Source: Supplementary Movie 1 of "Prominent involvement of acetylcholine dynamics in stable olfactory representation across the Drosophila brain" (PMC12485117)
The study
The authors use two-photon synthetic aperture microscopy (2pSAM) to record calcium together with acetylcholine or serotonin across about 43 regions of the central brain of living adult female Drosophila for about 2 h, while odors are delivered.

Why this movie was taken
It shows several trials from two example flies with pan-neuronal (nSyb-Gal4) expression. Top row: mean intensity projections (x-y, y-z, x-z) of jGCaMP7f (G7f, calcium; left) and rGRAB_ACh-0.5 (rACh, acetylcholine; middle) from one fly, and rGRAB_HTR2C-0.5 (r5-HT, serotonin; right) from another. Brain structure is grey; the hot colour scale is ΔF/F (10-37% for G7f, 10-23% for the others). Middle row: setup, progress bar, clock and stimulus state. Odors are OCT (blue), MCH (red) and EA (orange), 5 s each with 30 s intervals, pseudo-random, 180 trials in all. Bottom row: low-dimensional plots (manifolds) computed from single or combined signals; each line is one trial, coloured by odor; axes arbitrary. Clock: 16 min 11 s to 21 min 26 s. Scale bar length not stated.

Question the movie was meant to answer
Where and when does each signal change around odor delivery, and how do the trial traces for the three odors compare between signals?

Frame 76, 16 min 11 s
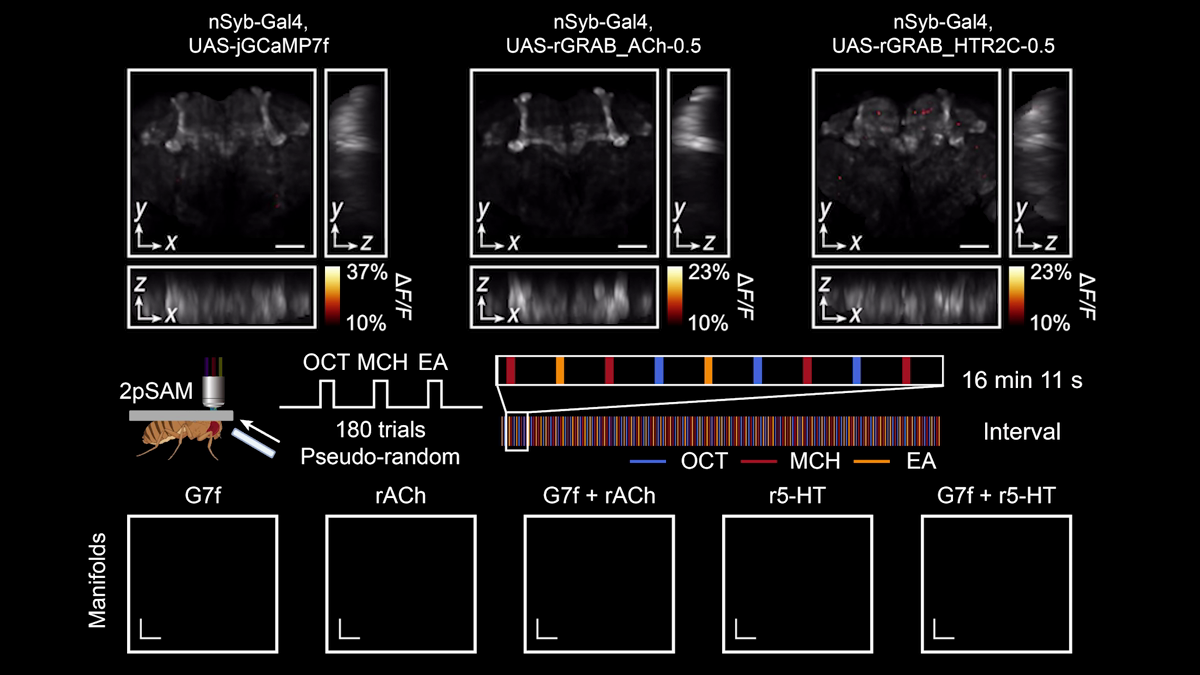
The central brain of an awake fly is between odor deliveries, with nearly all of its neuropil close to baseline. In flies generally, antennal receptor neurons excite glomeruli of the antennal lobes, and projection neurons carry the odor code to the lateral horn and to the Kenyon cells of the mushroom body. All three cell classes are largely cholinergic, so firing should raise calcium (jGCaMP7f) and, at their output synapses, extracellular acetylcholine (rGRAB_ACh-0.5). Serotonin comes from relatively few, widely branching neurons, so rGRAB_HTR2C-0.5 reports modulation that need not mirror local firing. Because nSyb-Gal4 places the sensors in nearly all neurons, each signal shows where calcium rises or transmitter arrives, not which cell type is responsible.

The paired mushroom body vertical lobes stand out in the structural signal, probably because Kenyon cell axons pack sensor-bearing membrane densely there; this is anatomy, not activity. During this interval acetylcholine shows no clear change above 10%, calcium exceeds it only in faint ventrolateral specks, and serotonin in a few scattered, mostly dorsal spots in the other fly. These could be spontaneous events or noise. No trial traces are drawn yet; the coming OCT, MCH and EA pulses will test whether each signal separates the odors.

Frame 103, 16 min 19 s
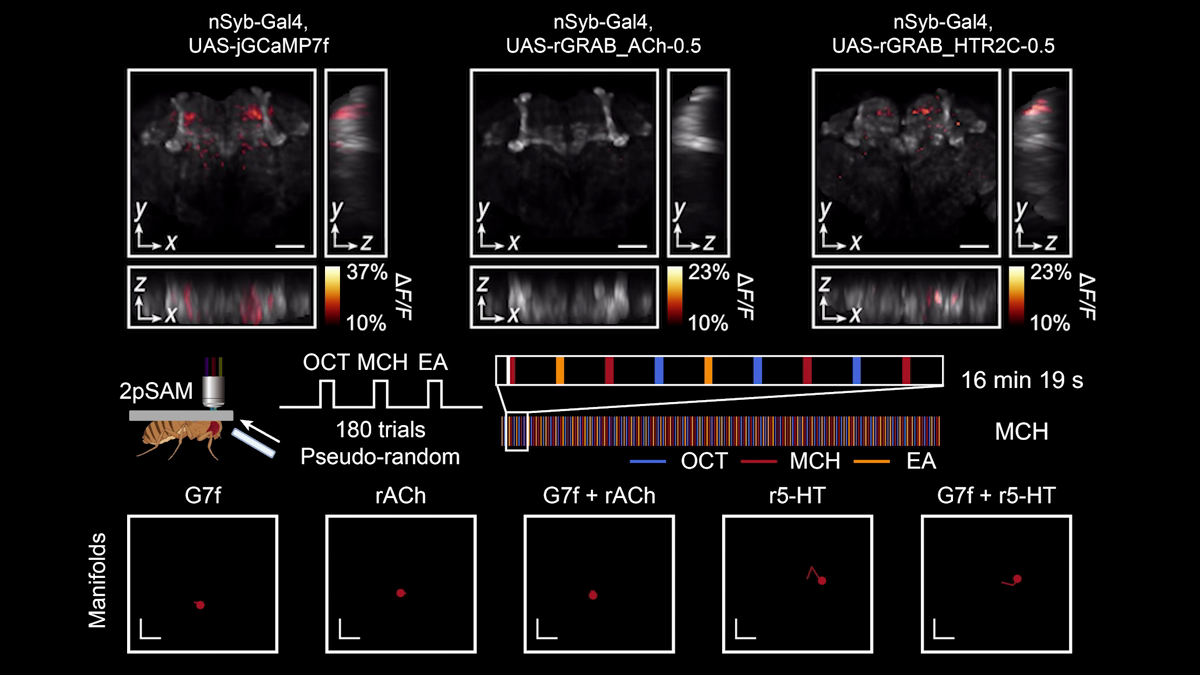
MCH has just reached the antennae, and the brain answers within about a second: calcium rises on both sides in dorsal neuropil beside and medial to the vertical lobes, with weaker patches lower down, near the midline. The dorsal sites probably lie in the superior protocerebrum, where mushroom body output and dopaminergic neurons meet other odor pathways; the lower patches may include antennal lobe. Mechanosensory or arousal responses to the pulse could contribute.

Acetylcholine still does not exceed 10%. Cholinergic relay is presumably under way, so release is probably too small or too brief, or the sensor too slow, to cross that threshold yet. In the other fly, the earlier serotonin spots had faded almost completely; a few dorsomedial specks return just before the stimulus label changes, and serotonin now rises clearly there, more on one side. Its start is therefore at least as early as calcium's in this trial, which suggests rapid local release, although the specks could be spontaneous.

The MCH traces begin just before odor onset. Calcium and acetylcholine have barely moved, while the serotonin traces were already drifting before the pulse, so that early path is not odor coding.

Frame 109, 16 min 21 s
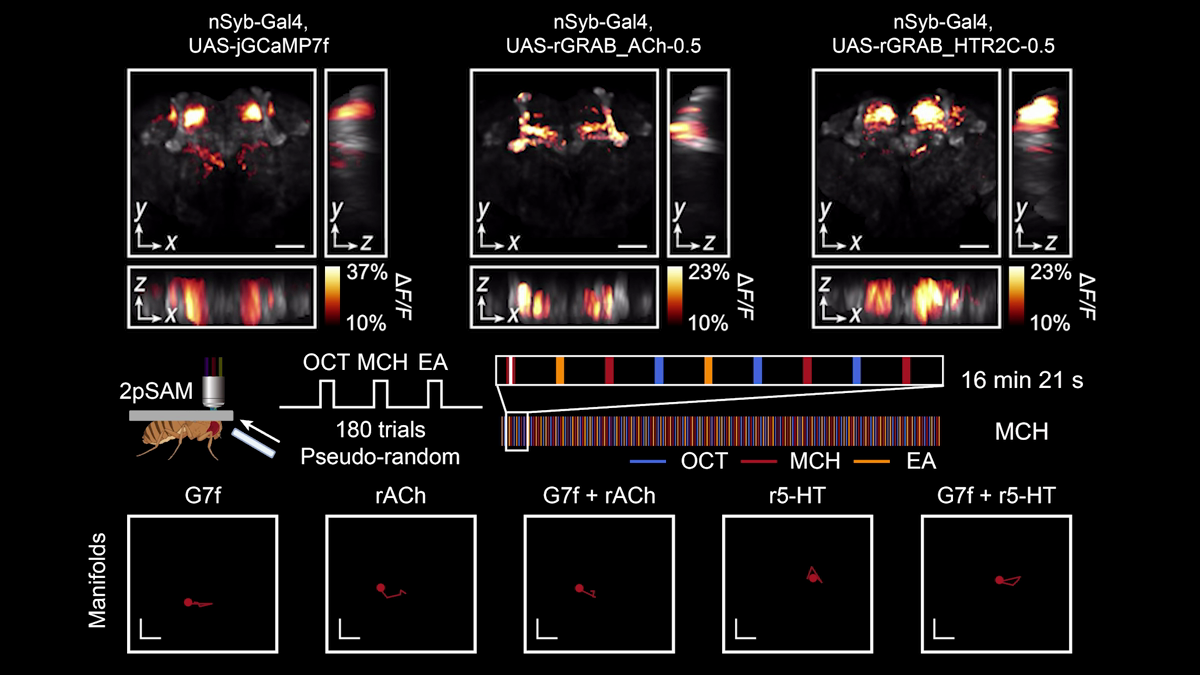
MCH is still on, but the calcium response has already peaked: within about a second it saturates the scale in dorsal neuropil flanking the vertical lobes, then fades there and in the lower patches. Receptor adaptation and inhibition probably explain this early decline.

In the same fly, acetylcholine rises sharply in the mushroom body, along the medial lobes and at the vertical-lobe bases, and reaches further up the vertical lobes as calcium falls. Kenyon cells, known to be cholinergic (PMC6641838), are the likely source. Their lobes show little calcium above 10%, perhaps because few Kenyon cells respond and the pan-neuronal average dilutes them. My suggestion that release was too small was wrong; the signal was only delayed.

In the other fly, serotonin started with the odor but is slowest to peak: it reaches its plateau only now, about 2 s in, in dorsomedial neuropil on both sides and mostly outside the lobes. Continued release, spread or sensor kinetics could stretch its rise.

The calcium trace reverses while acetylcholine's moves outward; a single MCH trial cannot show odor separation.

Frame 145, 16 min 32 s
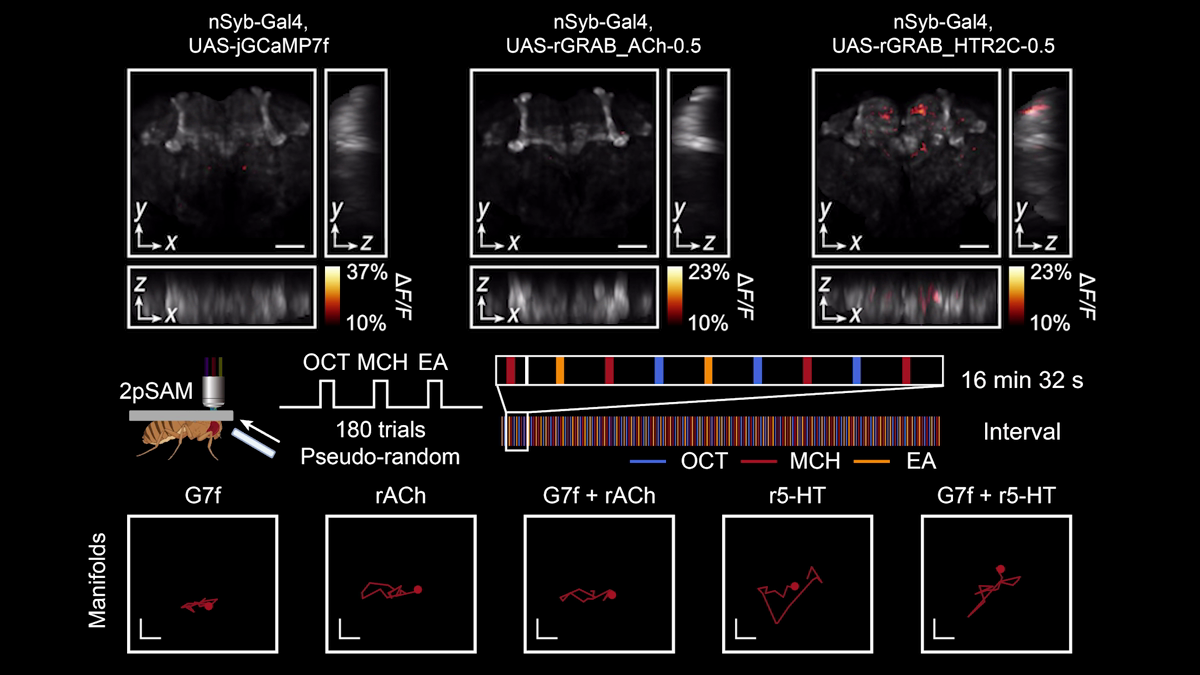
The brain is recovering from MCH, and each signal clears at its own pace. Calcium had dropped to dim dorsal patches by 16 min 23 s, with odor still on, so its early decline is not due to odor removal; this fits adaptation and inhibition. Acetylcholine left the medial lobes fastest, lasted somewhat longer at the vertical-lobe bases and in the vertical lobes, and was almost gone about 3 s after odor ended, as expected if Kenyon cell release stops and acetylcholinesterase destroys what remains.

In the other fly, serotonin stayed near its maximum until odor ended at about 16 min 24 s, had halved by about 16 min 28 s, and now leaves only spots in dorsomedial neuropil and near the midline. Continued release, slow reuptake by the serotonin transporter or slow sensor unbinding could each prolong it.

The calcium trace loops back near its start, whereas the serotonin trace swings far out during MCH and returns by another route. The acetylcholine trace keeps moving after the lobes fall below 10%, reflecting subthreshold change or noise.

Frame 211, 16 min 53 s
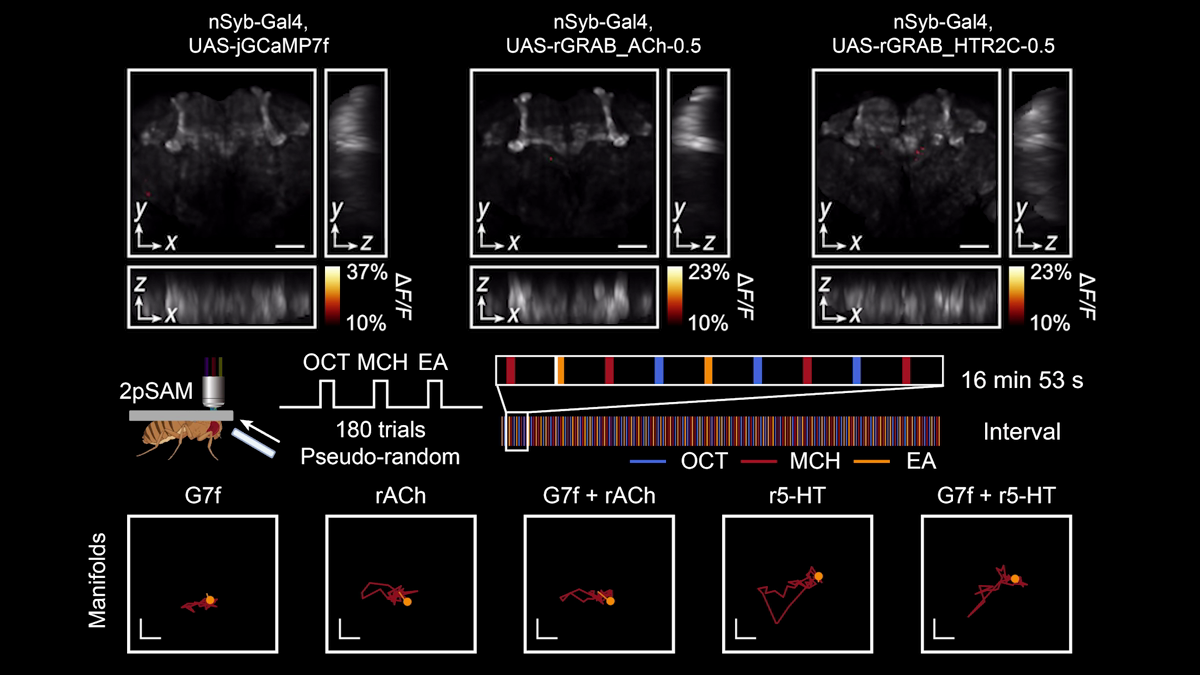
The brain has returned to rest before EA arrives, and serotonin is the last signal to clear. In the serotonin fly, the dorsomedial signal had largely gone by 16 min 36 s, leaving a few faint specks near the midline that still come and go. Reuptake and sensor unbinding have probably caught up with release, so little measurable serotonin from MCH carries into the next trial at this threshold. In the other fly, calcium and acetylcholine show only isolated, short-lived specks, which could be sparse spontaneous activity or noise.

The serotonin trace has come back near its pre-odor position, so its large MCH swing was a reversible excursion. The acetylcholine trace wanders within a compact region without any lobe response, which supports reading its late movement as subthreshold fluctuation or noise.

The EA traces have just begun, close to where the MCH traces settled. Stimulus state is still interval, so these first steps again show resting variation rather than EA coding.

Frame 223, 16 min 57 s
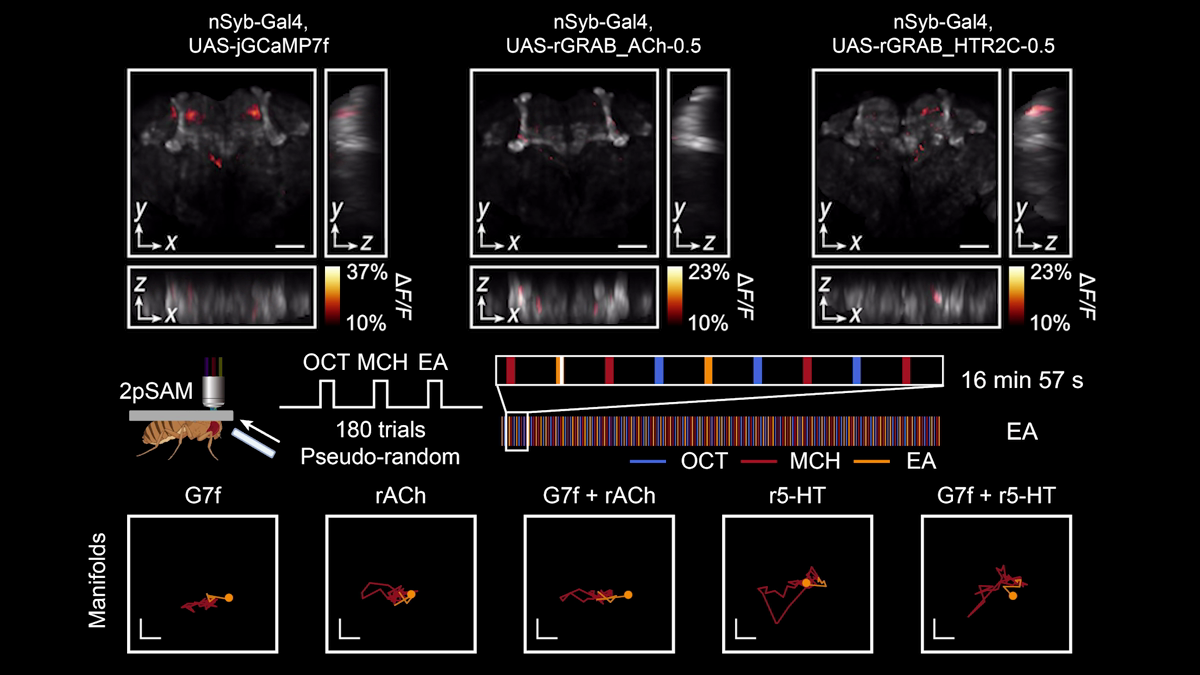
EA drives the same calcium-first sequence as MCH, but with weaker cholinergic and serotonergic responses. Within about a second of onset, calcium saturates the scale in dorsal neuropil on both sides of the vertical lobes, with smaller patches near the midline, then falls to remnants while EA is still on. The shared sites suggest common odor or arousal pathways; the repeated early decline supports adaptation and inhibition.

Acetylcholine rises just behind calcium at the vertical-lobe bases and patchily up the lobes, peaks around 16 min 55 s, and is already receding. EA probably recruits fewer Kenyon cells or drives less release, though one trial per odor cannot show this.

In the other fly, dorsomedial serotonin emerges only about 2 s after onset, almost entirely on one side, and has already stopped growing. It stays far smaller and dimmer than after MCH, so EA probably engages fewer serotonergic neurons, or the same ones more weakly.

The calcium trace barely moves during peak calcium, then steps away from the MCH path as the signal fades, so its distance does not simply track brightness. The acetylcholine trace stays compact. These are hints of odor differences, not proof.

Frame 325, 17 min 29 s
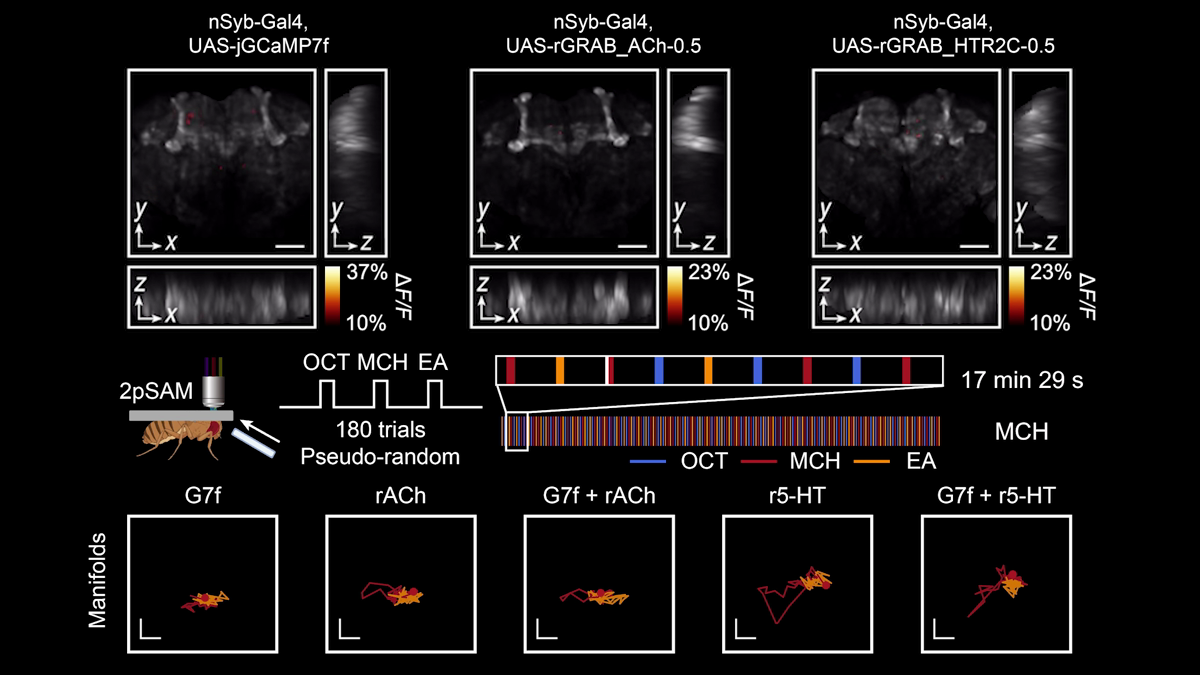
The brain recovers from EA faster than it did from the first MCH pulse, then meets MCH again. By 17 min 3 s, a few seconds after EA ended, calcium and acetylcholine are at or near baseline, and dorsomedial serotonin in the other fly has gone too, whereas after MCH it lingered for about 8 s. EA probably released less serotonin, leaving reuptake less to clear, though the fly's changing state could also explain the difference. All three then stay quiet through the interval.

EA's serotonin trace never makes the wide MCH-like excursion. It keeps wandering after serotonin falls below 10%, about as far as during EA, so resting drift can rival a weak odor response. The calcium trace has returned from its EA excursion to the region shared with MCH.

With MCH just on, faint calcium specks appear beside one vertical lobe and near the midline, and serotonin specks near the midline. These may be the first responses, but they are little above resting flicker; acetylcholine shows no clear rise.

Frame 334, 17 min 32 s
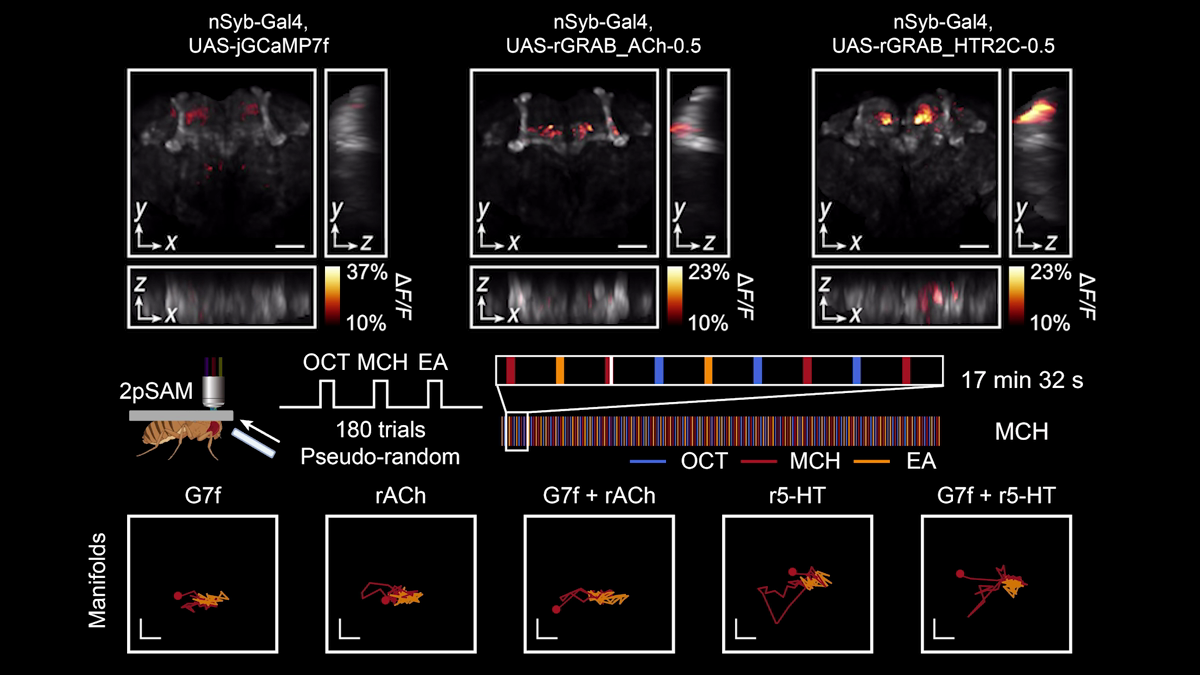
The second MCH pulse brings back the calcium, acetylcholine, serotonin sequence. About two seconds after MCH starts, calcium reaches the top of the scale in dorsal neuropil beside both vertical lobes, so the faint specks seen there a moment earlier were probably its start. It then fades to weak patches with MCH still on, again fitting adaptation and inhibition.

Acetylcholine rises almost with calcium, along the medial lobes and at the vertical-lobe bases. It has since left most of the bases but persists in the medial lobes, the reverse of the first MCH pulse, when the bases and vertical lobes stayed active longer. Clearance is therefore not fixed by lobe position; which Kenyon cells are recruited, or how strongly, may set it. In the other fly, dorsomedial serotonin is near its peak, strongest on one side. Its strong return after the weak EA response argues against simple run-down and favors an odor difference.

The calcium and calcium-acetylcholine traces again leave on the MCH side, away from EA: a first hint of repeatability. The serotonin trace, though, moves only modestly so far, without retracing its first MCH swing.

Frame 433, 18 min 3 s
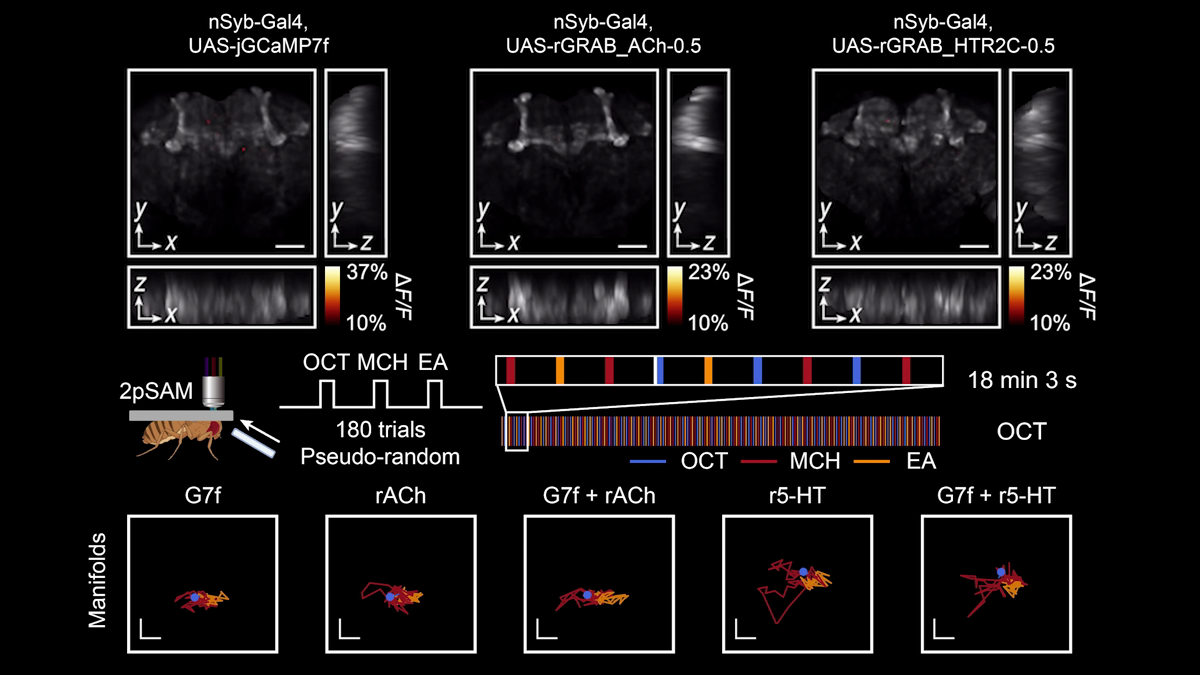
The brain clears the second MCH response in the same order as the first, and serotonin is again last. By 17 min 37 s, a few seconds after odor ended, calcium and acetylcholine are down to faint traces, acetylcholine's near the medial lobes. Dorsomedial serotonin in the other fly is weaker but still present on both sides; it nearly disappears by 17 min 42 s and is gone by 17 min 48 s. This slow tail resembles that after the first MCH pulse and outlasts EA's, consistent with MCH releasing more serotonin and leaving transporters more to remove, though slow sensor unbinding could contribute.

The second MCH serotonin trace has looped back toward rest without repeating the first's wide swing. Similar anatomy and timing therefore do not guarantee the same path; internal state or drift could alter it.

OCT has just begun, with no clear response beyond isolated specks. Its starting points lie in or near the resting region, so they do not yet show OCT coding.

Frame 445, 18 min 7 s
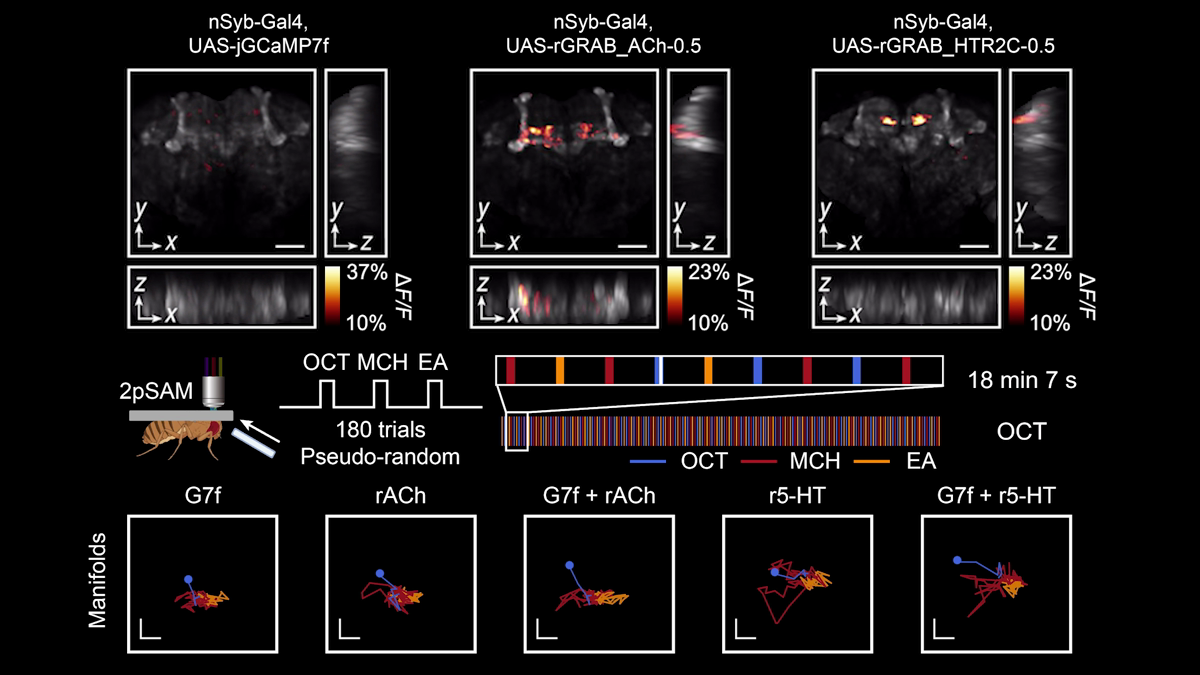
OCT drives the same calcium, acetylcholine, serotonin sequence, at the sites used by MCH and EA. Within about a second, calcium saturates the scale in dorsal neuropil on both sides, with weaker patches toward the midline; by 18 min 7 s only specks remain with OCT still on. This early decline after all three odors fits adaptation and inhibition, and the shared sites fit a common odor or arousal component.

Acetylcholine rises about a second behind calcium along the medial lobes and at the vertical-lobe bases. It now persists mainly in the medial lobes, more on one side, probably from Kenyon cell release. In the other fly, dorsomedial serotonin climbs steadily on both sides and is now strong, again outlasting the calcium seen in the first fly.

The calcium, acetylcholine and both combined traces leave in a direction neither MCH nor EA took, mostly as calcium fades. The serotonin trace alone stays within MCH territory. This hints that regional activity patterns distinguish OCT better than serotonin does, but it is one trial.

